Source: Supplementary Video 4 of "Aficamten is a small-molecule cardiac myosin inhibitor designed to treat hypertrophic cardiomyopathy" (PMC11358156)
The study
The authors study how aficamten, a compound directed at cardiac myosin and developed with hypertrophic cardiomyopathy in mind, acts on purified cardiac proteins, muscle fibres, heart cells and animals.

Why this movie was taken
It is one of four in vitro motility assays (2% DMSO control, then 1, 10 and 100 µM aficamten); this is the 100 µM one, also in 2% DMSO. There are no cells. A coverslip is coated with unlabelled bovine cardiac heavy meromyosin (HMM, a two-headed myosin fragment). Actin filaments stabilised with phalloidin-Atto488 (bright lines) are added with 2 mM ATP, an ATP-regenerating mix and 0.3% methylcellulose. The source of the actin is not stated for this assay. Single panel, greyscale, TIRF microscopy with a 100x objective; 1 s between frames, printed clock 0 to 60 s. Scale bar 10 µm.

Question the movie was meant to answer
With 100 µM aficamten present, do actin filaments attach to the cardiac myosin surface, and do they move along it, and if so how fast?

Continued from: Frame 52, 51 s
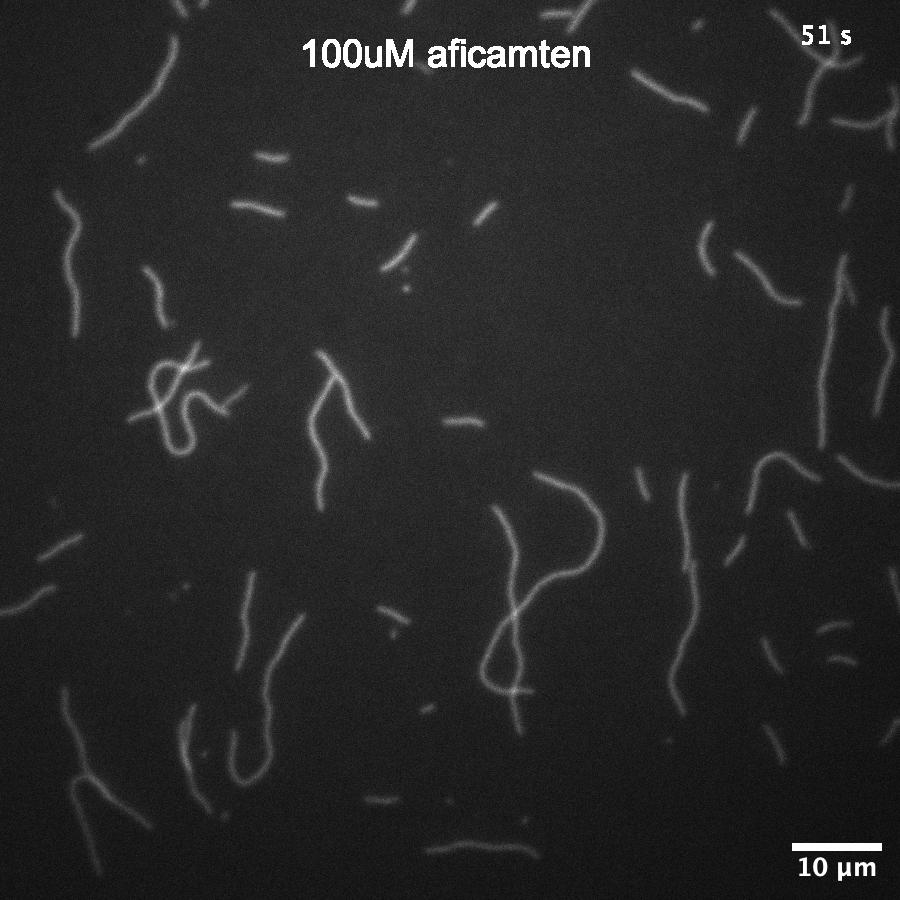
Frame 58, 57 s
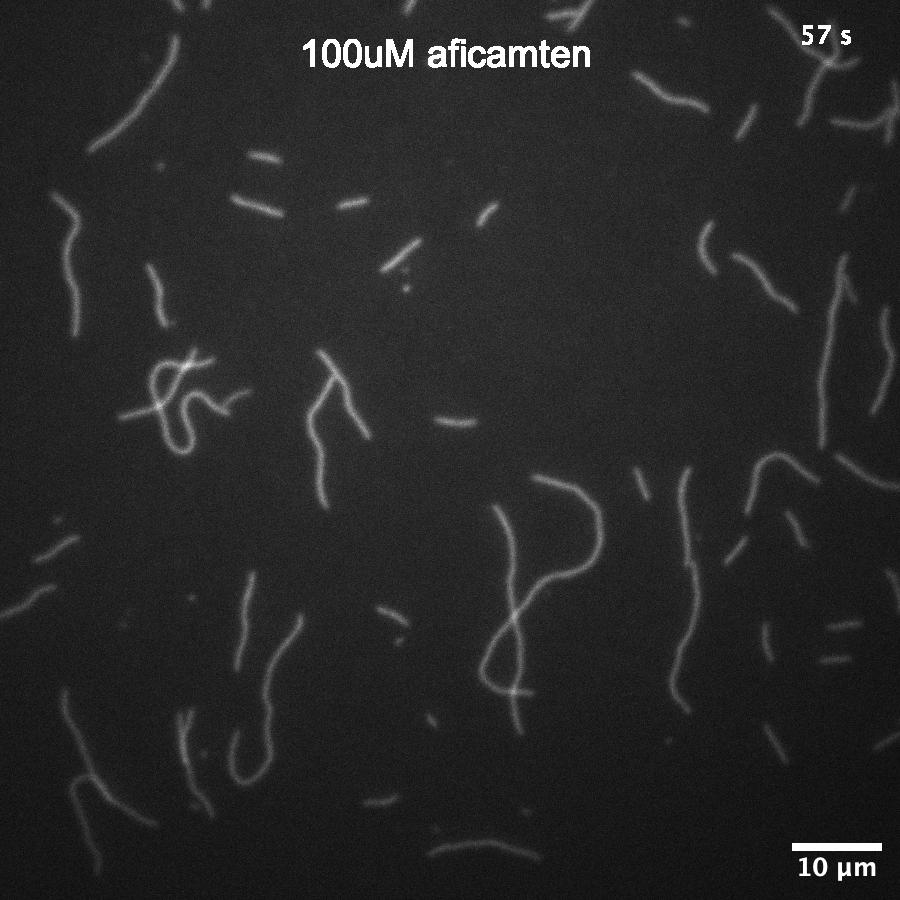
Aficamten-inhibited myosin still does not transport the actin population, but with the movie nearly over one short filament has kept a course. The filament that arrived near the lower right at 18 s slips more than 1 µm again, making nearly 5 µm in one direction since landing, about 0.12 µm/s with pauses and small reversals. The neighbour below it slides the other way, so local flow does not carry both. Slow drive by a few uninhibited heads is possible. It is also the one such run among more than a dozen mobile short filaments, so chance cannot be ruled out.

The 3.5 µm filament, the isolated 4.5 µm one and a third short filament each end about 1 µm away, all the same way, but their timing differs: the isolated one moves mostly by 53 s and then jitters, the 3.5 µm one mostly in the last second, and the third reverses at 55 s before advancing again. That fits diffusion on loose contacts.

The filament across the tangle slips lengthwise again, its left end gaining up to about 1 µm as its upper end draws back. The bottom filament bows into an arc with its ends held, and a fragment about 1.5 µm long turns sharply. The crossed loop and hairpin hold throughout. Retention by nonspecific contacts or methylcellulose, rather than HMM alone, also remains possible.

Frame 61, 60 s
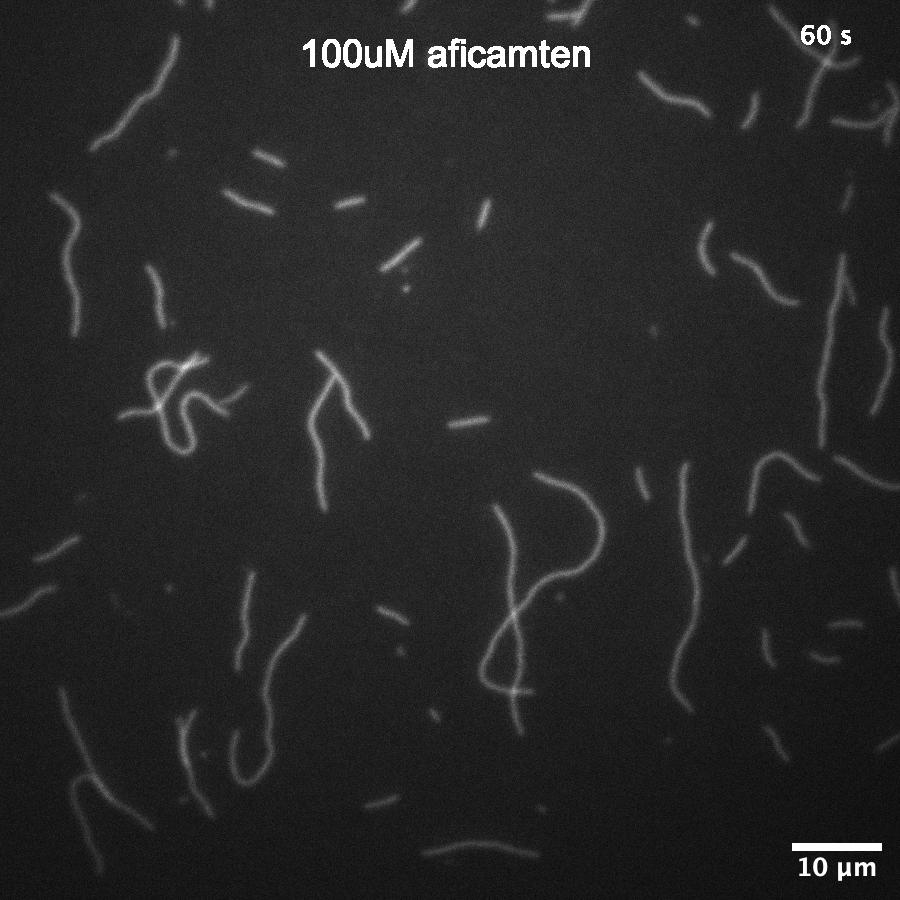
The cardiac myosin surface ends the minute at 100 µM aficamten still holding actin but not transporting the population. The isolated 4.5 µm filament slides about 1.5 µm, mostly between 58 and 59 s and opposite to its previous drift, then nearly stalls, while the 3.5 µm filament pivots with little net travel as its longer neighbour slips about 1 µm the other way. Another short filament swings about 20° in place. Loose contacts and diffusion still explain this mix best. In the end-to-end pair, the upper filament shifts about 0.5 µm and the offset at the overlap disappears, so slack or side-by-side alignment probably adjusted there. The crossed loop and hairpin keep their routes to the end.

The movie's answer is therefore attachment or close retention with a population gliding speed near zero; rare strokes, or slow drive of one or two filaments near 0.1 µm/s, cannot be excluded. The companion movies support blaming the drug: with DMSO alone, many filaments glide at about 0.5 to 0.9 µm/s under otherwise matching conditions. Some filaments sit still there too, so not every held filament here owes its arrest to aficamten.

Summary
Cardiac HMM heads on the glass should bind actin, swing and release it using ATP, so that many heads together glide each filament. Other work describes aficamten as slowing phosphate release and favouring a weakly actin-binding state (PMC12292775), which would leave few heads able to produce force. At 100 µM, the surface kept actin close but did not transport the population. The crossed loop and hairpin held their routes from 0 to 60 s, probably at several contacts. Many short filaments slipped, pivoted and reversed. One about 3 µm long turned and shifted nearly 3 µm by 33 s, then was almost back at its starting place and angle by 60 s; the isolated 4.5 µm filament slid about 2 µm at 36–39 s and back again by 44 s. Diffusion predicts both. A kinked filament separated between 7 and 8 s; its loose piece later slid about 4 µm back across its partner, at 27–31 s. Another filament arrived at 17–18 s.

Two filaments did keep a course. The upper filament of the end-to-end pair moved about 4.5 µm away from its partner, mainly before 15 s and after 44 s. The newcomer crept about 5 µm one way between 18 and 60 s.

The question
Mostly answered. Actin stays at the surface, but general sustained gliding is absent: at 60 s only about 8% of filament length lies more than about 0.5 µm from where actin lay at 0 s. The same measure gives about 54% with DMSO alone, 61% at 1 µM and 15% at 10 µM, and moving DMSO filaments travel at about 0.5 to 0.9 µm/s. The arrest therefore goes with high aficamten, though this is one field per condition and some filaments are static in DMSO too. The exceptions here are slow: about 0.07 µm/s for the pair's upper filament, 0.12 µm/s for the newcomer, and a slip of about 2 µm along its path by the longer limb of the lower-left inverted-Y. Slow residual drive or diffusion could explain them. Bursts of about 1 to 1.6 µm/s, at 27–28, 38–39 and 58–59 s, did not persist. The movie cannot separate HMM binding from nonspecific contacts or methylcellulose crowding.

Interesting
1. The pair loses its roughly 4 µm of overlap and looks continuous at 60 s. Methylcellulose near this concentration can bundle actin (PMC2443286, at much higher actin) and should favour overlap, so rare strokes are possible, though diffusion remains plausible. The newcomer's one-way creep raises the same question. Two-colour actin with polarity marks, with and without ATP, would test both.

2. Short filaments are more mobile than long ones on average, but the trend is weak, because the short ones fall into two groups. Several 2.5 to 4 µm long stay fixed for the whole minute, while others of equal length wander about a micrometre every few seconds. That looks less like drag rising with length than like a few firm contacts that a short filament either meets or misses. Tracking at several HMM densities, and on HMM-free glass, would test it.

3. Tight bends persist while a filament of about 11 µm shuttles lengthwise across the tangle, both its ends shifting together by about 1 µm. Firm contacts on one filament and none on its neighbour point to sparse strong anchors, perhaps ATP-insensitive dead heads, which are known obstacles in this assay (PMC6494787), or bare glass, rather than weak binding everywhere. Removing dead heads by actin sedimentation, varying ionic strength, and washing out the drug while imaging the same filaments would help.

